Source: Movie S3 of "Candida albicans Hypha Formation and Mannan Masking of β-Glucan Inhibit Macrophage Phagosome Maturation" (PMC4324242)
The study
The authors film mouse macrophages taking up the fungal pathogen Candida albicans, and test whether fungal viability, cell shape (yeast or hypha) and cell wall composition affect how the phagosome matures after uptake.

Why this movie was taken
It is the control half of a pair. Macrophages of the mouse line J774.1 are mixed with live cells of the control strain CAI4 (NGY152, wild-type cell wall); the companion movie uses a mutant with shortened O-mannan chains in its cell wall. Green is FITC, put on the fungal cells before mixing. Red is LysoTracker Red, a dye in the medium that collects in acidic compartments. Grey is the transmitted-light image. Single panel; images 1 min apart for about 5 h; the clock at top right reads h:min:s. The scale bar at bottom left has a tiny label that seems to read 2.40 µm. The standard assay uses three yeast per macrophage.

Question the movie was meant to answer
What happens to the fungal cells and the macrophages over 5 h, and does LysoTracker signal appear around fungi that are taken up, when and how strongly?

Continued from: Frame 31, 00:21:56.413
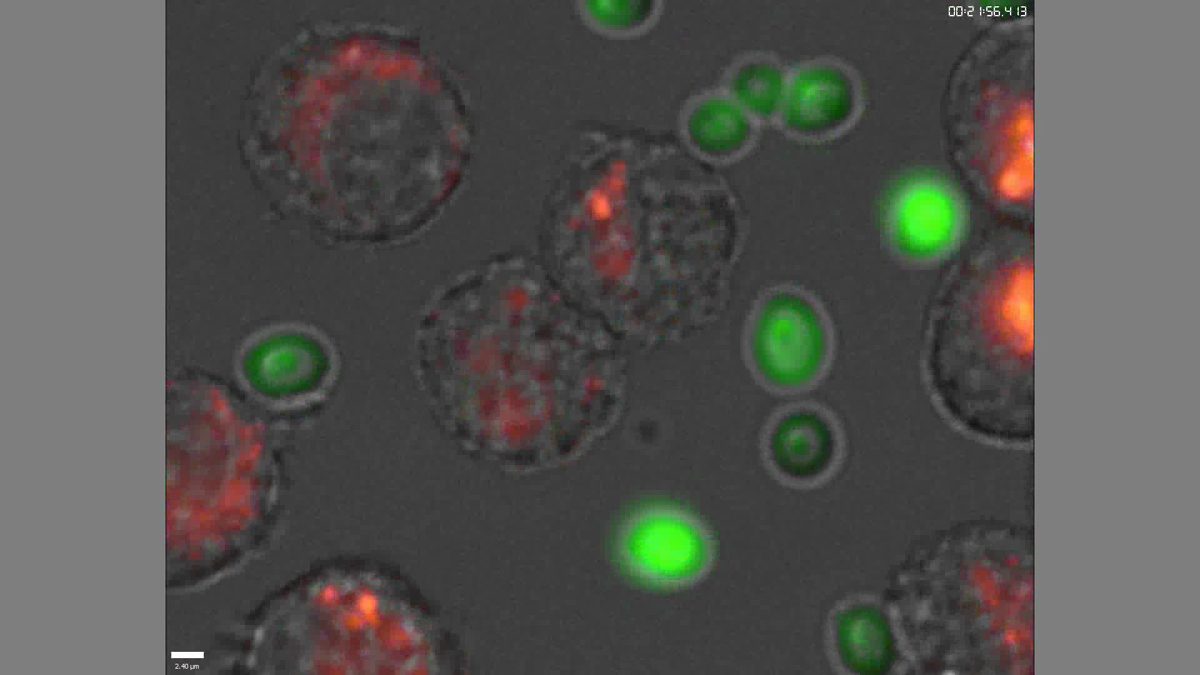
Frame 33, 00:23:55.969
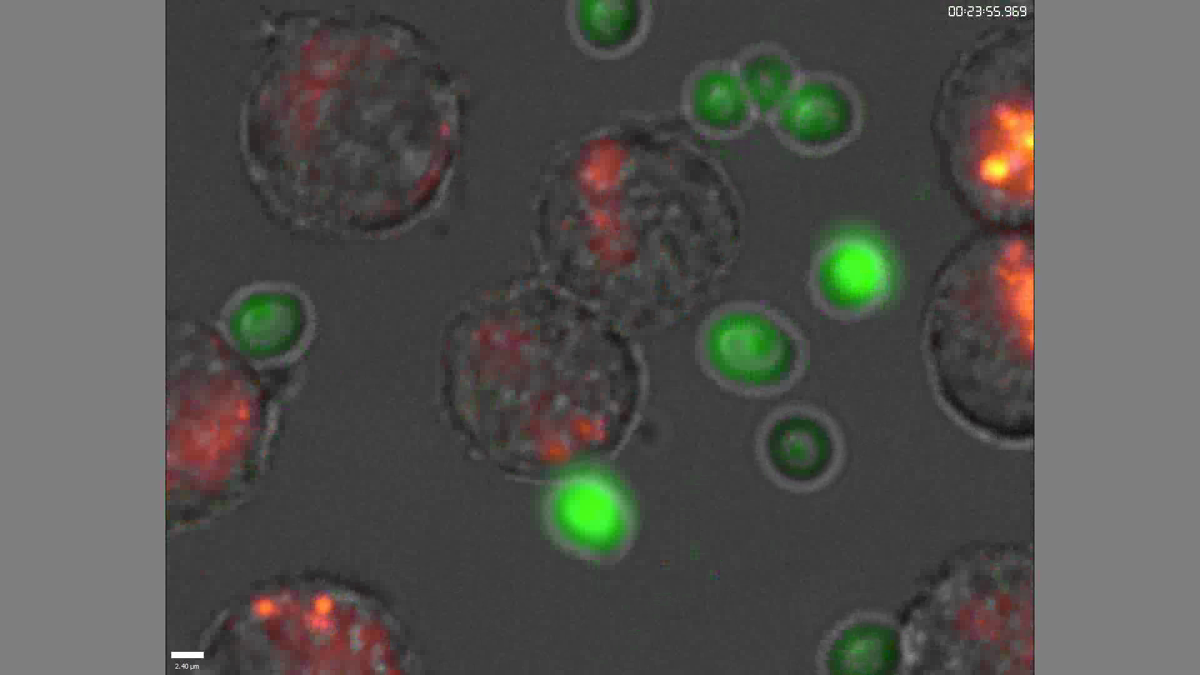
The macrophage that reached the lone yeast appears to have bound it: the cell shifts 3–4 µm in two minutes and the yeast turns and travels with it, while other yeast drift independently. Receptor binding to the fungal wall would explain this shared movement better than chance contact, although pushing remains possible. The thin edge first extends along one side of the yeast, then shrinks to a short stub, so my suggested early cup either failed or was only a transient actin-driven lamella. The yeast remains outside, with no LysoTracker ring.

A heavily labelled yeast moves about 4 µm in the last minute to touch the lower paired macrophage. Acidic organelles now lie just inside that contact, but this cell held some on that side before the yeast arrived, so targeted delivery cannot be claimed. The other heavily labelled yeast leaves the two neighbouring macrophages; their strong LysoTracker signal involves no visible fungus. No germ tube is visible.

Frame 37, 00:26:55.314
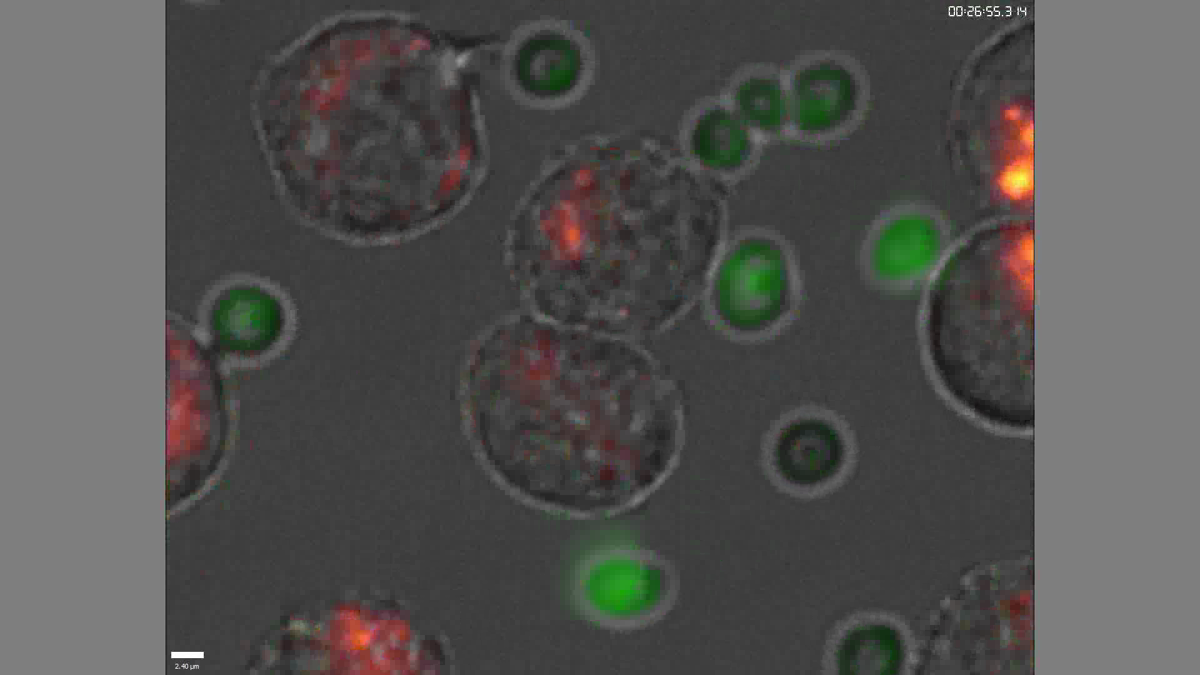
The macrophages are making more contacts with yeast but still have engulfed none. The large macrophage shows the clearest active step: in the last minute it extends a thin process whose tip reaches a lone yeast. That yeast, probably the one drifting nearby, moved about 5–6 µm toward the cell in the same minute, so filopodial capture is possible, but chance drift could equally have brought it to the tip.

The macrophage thought to have bound its yeast draws its margin back about 4 µm; the yeast follows only partway yet still touches it through a narrow neck. This supports a small adhesive link, not a closing cup. On the upper paired macrophage, the yeast chain pivots but keeps its end against the cell, and an oval yeast turns to lie along its margin.

The lower paired macrophage loses its heavily labelled yeast within a minute, and its acidic cluster disperses by the next, so no phagosome formed there. FITC dims in all yeast together, probably from a focus change. No LysoTracker ring or germ tube is visible.

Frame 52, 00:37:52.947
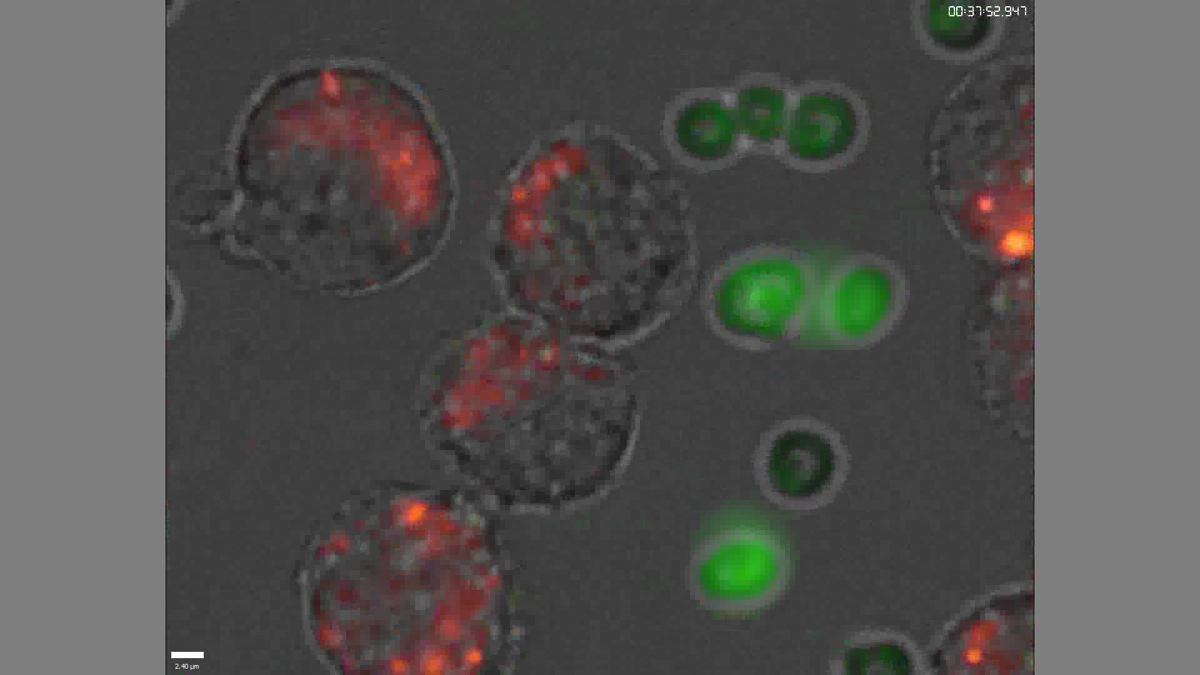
The macrophages lose most of their yeast contacts and still have engulfed none, so touch alone is not leading to uptake here. The large macrophage's yeast is free within a minute, which makes chance contact likelier than filopodial capture. The upper paired macrophage keeps the oval yeast against its margin until about 34 min, then draws away from it and the yeast chain. That oval yeast now touches a heavily labelled one. The macrophage with the narrow adhesive link leaves the field, its outcome unknown.

The macrophages are becoming more polarised. From about 33 min, the large cell holds its LysoTracker-positive organelles in a crescent on one side, then extends a ragged, probably actin-driven process opposite them. The lower paired cell's acidic organelles regroup toward its partner. The lowest macrophage advances about 9 µm, mostly after 34 min, to meet that pair, probably by crawling. LysoTracker looks stronger in several cells, from dye uptake or refocusing, but rings no fungus. No germ tube is visible.

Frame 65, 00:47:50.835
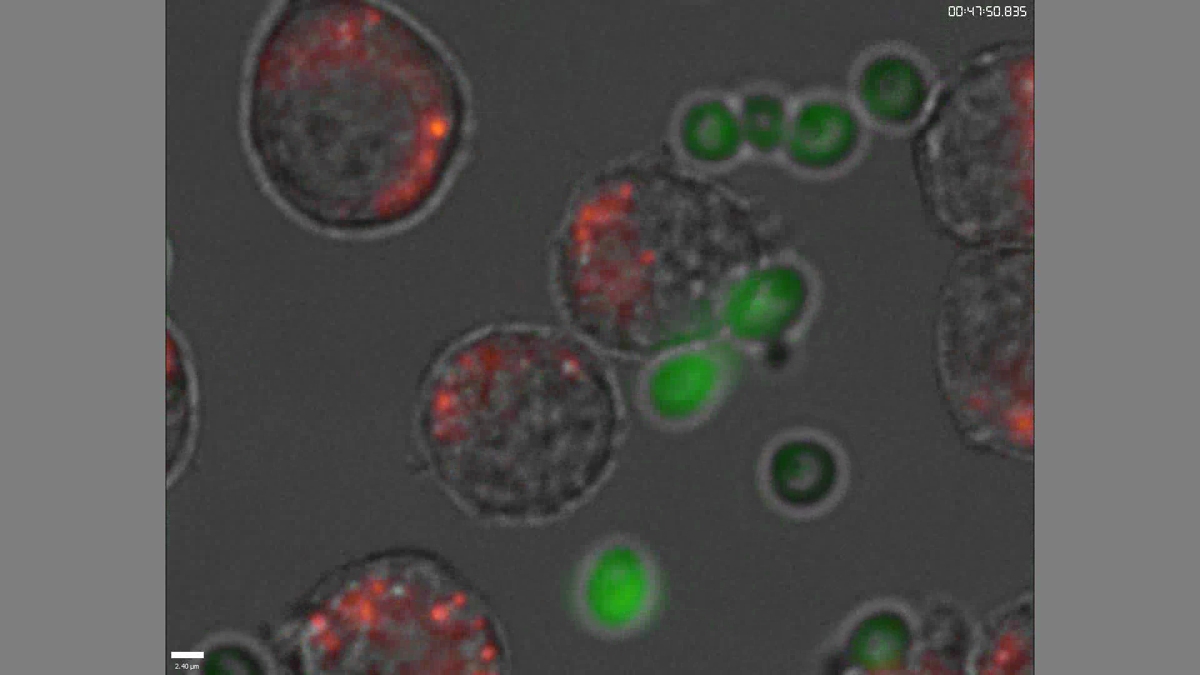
The upper paired macrophage has now made the most sustained contact with a yeast so far, by moving to it. The cell advances about 5 µm, reaches the oval yeast by about 41 min and overlaps its near side by 48 min, while the yeast barely moves after contact. Crawling with receptor binding fits this better than drift and may mark early engulfment, but the macrophage could simply lie over the yeast. Its acidic organelles stay on the far side, with no LysoTracker ring.

From about 43 min, this yeast carries a small, dark, FITC-negative knob at its outer end. It stays in place there, so it could be a new bud or germ tube with unlabelled wall, though attached debris is possible.

A heavily labelled yeast separates, then wedges between the paired macrophages and remains against the upper one. At the lower field edge, another macrophage's ragged, LysoTracker-positive margin now abuts a yeast, but enclosure is unclear. The large macrophage withdraws its process, while the lowest cell retreats from the pair.

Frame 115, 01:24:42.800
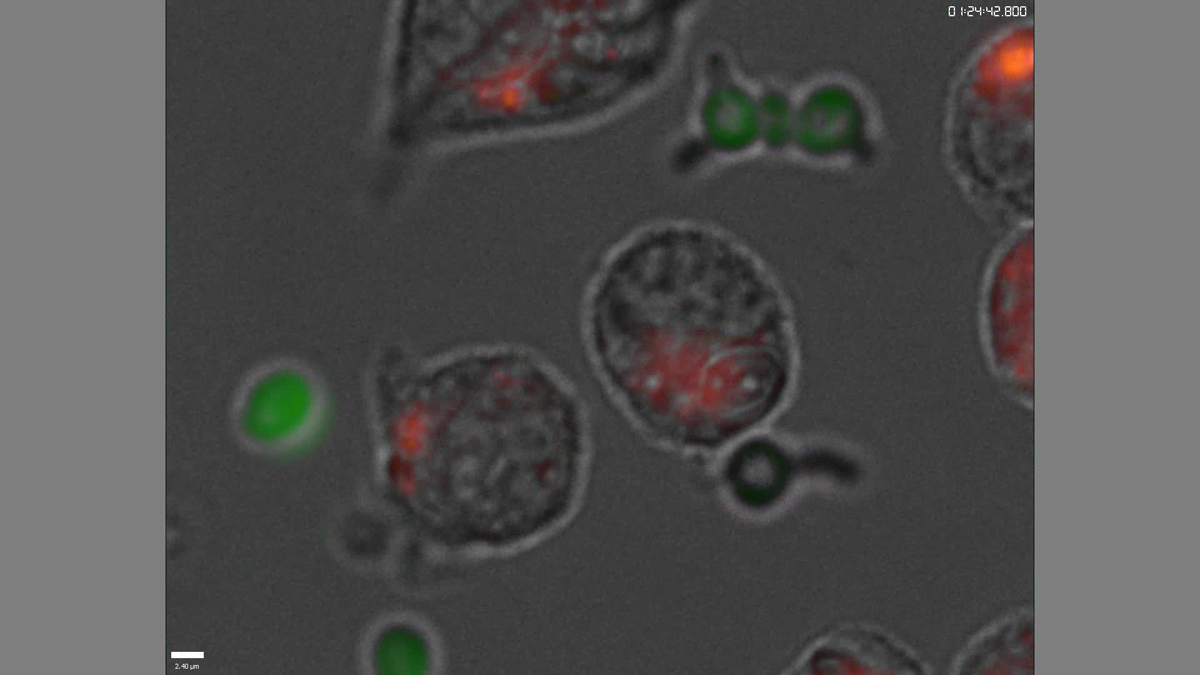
Macrophages have begun engulfing *Candida*: three take in a yeast in this interval. One at the lower field edge spreads over a yeast from 0:48 and covers it by 0:51; LysoTracker-positive organelles crowd around it, and its FITC is lost by 0:58, although the cell is also slipping out of view. The upper paired macrophage advances over the oval yeast from 1:00 and holds it inside its margin by 1:02, still brightly FITC-rimmed. Within the next minute that FITC vanishes, while yeast outside keep theirs. Acid quenches FITC, so a sealed, acidifying phagosome is likely, though a focus change could contribute. Acidic organelles reach this compartment by about 1:08 and overlap one side now, without a complete ring.

The large macrophage closes over a germinating yeast between 1:18 and 1:21. LysoTracker appears on the yeast's near side at once, and its FITC is fading.

*Candida* is also switching to hyphal growth. The oval yeast's knob lengthened before uptake, so it was a germ tube. The lone yeast starts one by about 1:00; now some 5 µm long, it lacks FITC, as new wall should. The chain sprouts later. The heavily labelled yeast form none, supporting poor viability.

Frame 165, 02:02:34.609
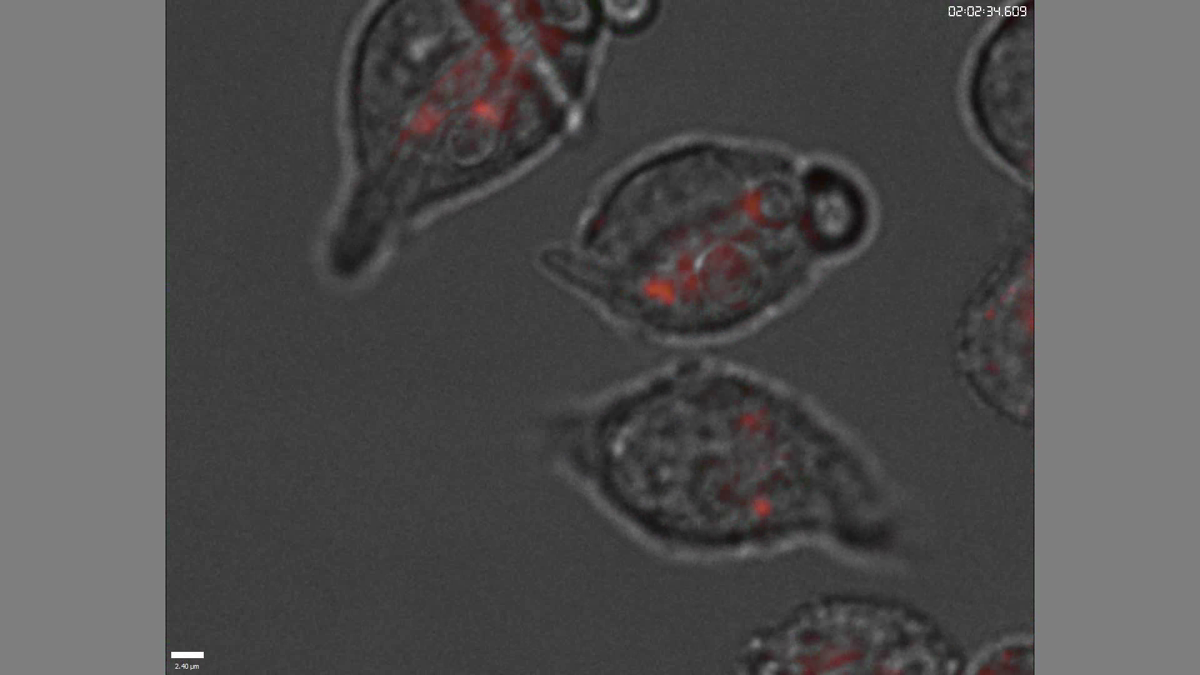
Several engulfed yeast now sit in compartments that look acidic. The chain breaks up by about 1:46: one yeast stays beside the large macrophage, and the upper one spreads over the other two. The larger enters with a bright FITC rim at 1:52. In the next minute FITC drops sharply as LysoTracker reaches the rim, and from 1:54 to 1:58 acidic signal follows about 90–100% of its outline with no FITC left. Lysosome fusion and acid quenching would explain this exchange. The smaller yeast loses FITC by 1:56 beside an acidic cluster. The oval yeast, still without FITC, now bulges from the cell edge with acidic organelles only on its inner side.

In the large macrophage, LysoTracker surrounds most of the ingested yeast at 1:27, after its FITC has gone, then becomes one-sided. A hypha already projects past that cell by 1:54, flanked inside by acidic organelles.

The lower paired macrophage crawls about 12 µm to the lone yeast, covers its round end by 1:38 and tapers along the germ tube, probably by actin assembly. FITC persists there until 1:51, then disappears with only faint acidic flecks, so acidification may be slower or the cup unsealed.

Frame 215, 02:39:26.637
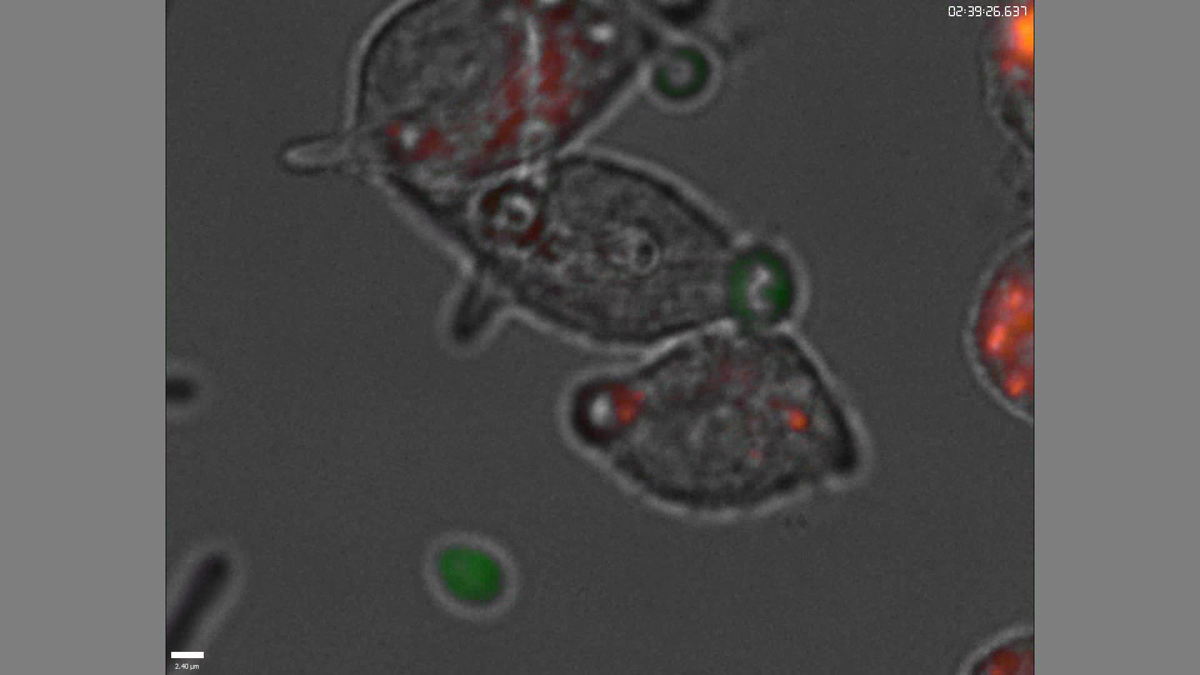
*Candida* now outgrows the macrophages faster than they enclose it. The hypha in the large macrophage lengthens outside the cell from about 4 to 12 µm between 2:08 and 2:26, through tip growth and perhaps the cell sliding back. By 2:33 the upper macrophage presses against the large one and overlaps this hypha.

Acidic phagosomes persist but start to fail. The chain yeast in the upper macrophage keeps a patchy LysoTracker rim as it moves to that contact, still about two-thirds complete at 2:36–2:39. In the large macrophage, acidic signal surrounds a yeast at 2:28; the yeast then slides to the margin, protrudes by 2:33 and shows FITC at 2:34. The bulging oval yeast regains FITC in the same minute, its first since 1:03, and has no LysoTracker around it. A leaking or reopened phagosome would relieve acid quenching, although two yeast changing together could partly reflect focus. The upper macrophage's acidic signal then falls by more than half.

In the lower macrophage, LysoTracker stays on the inner side of a round bulge from about 2:20, probably the lone yeast. A heavily labelled yeast arrives ungerminated, again suggesting poor viability.

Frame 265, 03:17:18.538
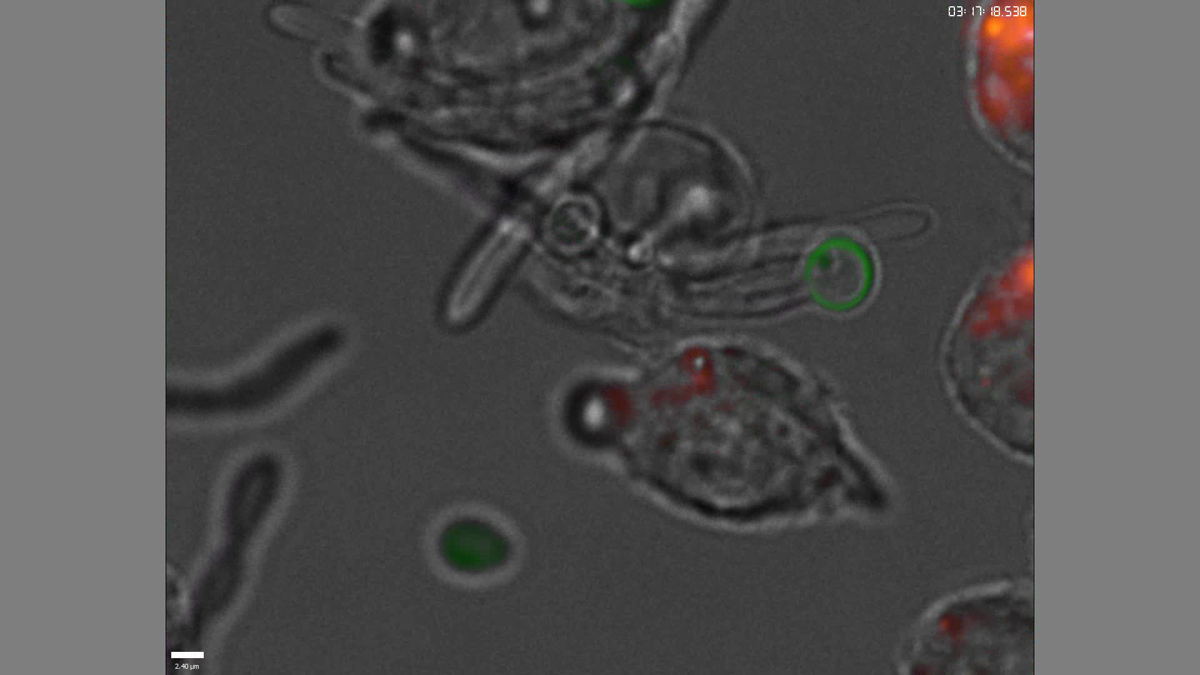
The upper macrophage loses its acidic compartments before it visibly collapses. At 2:40 LysoTracker disappears from the whole cell within a minute, and FITC returns to the chain yeast whose acidic rim has gone. Other labelled yeast barely change and a neighbouring macrophage stays bright, so failed acidification explains this better than focus or dye loss. In RAW macrophages, growing hyphae rupture and neutralise phagosomes, often without killing the cell (PMC6134096). Here the margin is ragged by 2:45, and by 2:58 the cell is a flattened remnant with a balloon-like swelling, exposing filaments from its bulging yeast, so death is probable. Hyphal stretching, a fungal toxin or pyroptosis could be responsible.

The large macrophage follows. Most of its LysoTracker is gone by 2:52, with thin strands remaining until about 3:02, and FITC brightens on yeast in or against it from 2:56, as if their compartments had lost acid too.

The lower macrophage's signal almost vanishes around 3:03 but returns by 3:17, so it survives. One freed hypha lengthens about 2.5 µm past the neighbouring yeast from 2:58 to 3:17, roughly 0.13 µm per minute. The heavily labelled yeast remains ungerminated.

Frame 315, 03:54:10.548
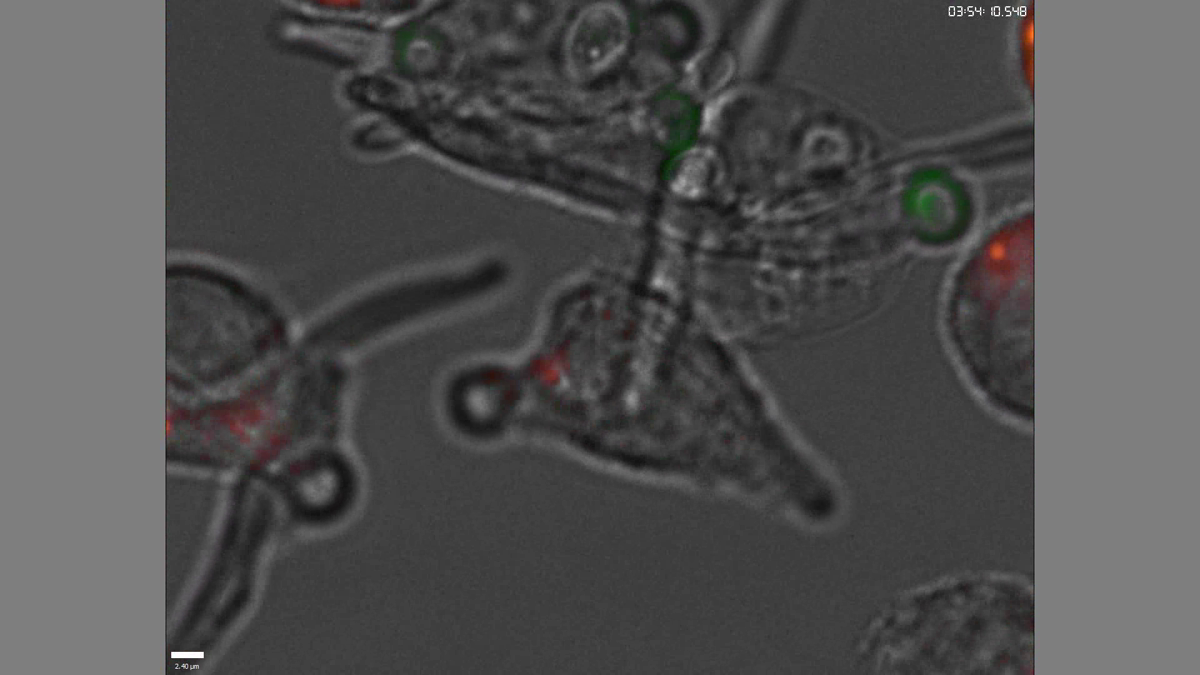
The surviving macrophages are now confronting filaments too long to enclose. The large macrophage and the flattened remnant beside it regain no LysoTracker signal, which supports lasting loss of acidification and probable death, while their fungi persist, several with FITC visible on the wall. The hypha beside the bulging yeast gains about 2.5 µm by 3:33, roughly 0.15 µm per minute, and more by 3:41 before crossing the field edge. Tip growth therefore continues at a similar pace without an intact host cell.

A LysoTracker-rich macrophage carrying a round, bulging body arrives by 3:41 and spreads over neighbouring hyphae by 3:48. By 3:54 a long filament projects from it again, so coverage was incomplete, through either cell retraction or hyphal sliding.

The lower macrophage's acidic signal recovers to a peak at about 3:23, concentrated beside its bulge and around a small compartment against the remnant. Both fade by 3:48 and partly return, still without a complete ring around the bulge. By 3:54 the cell has widened and overlaps another hypha; engulfment is possible, but so is simple overlap. The heavily labelled yeast stays ungerminated until it leaves view after 3:41.

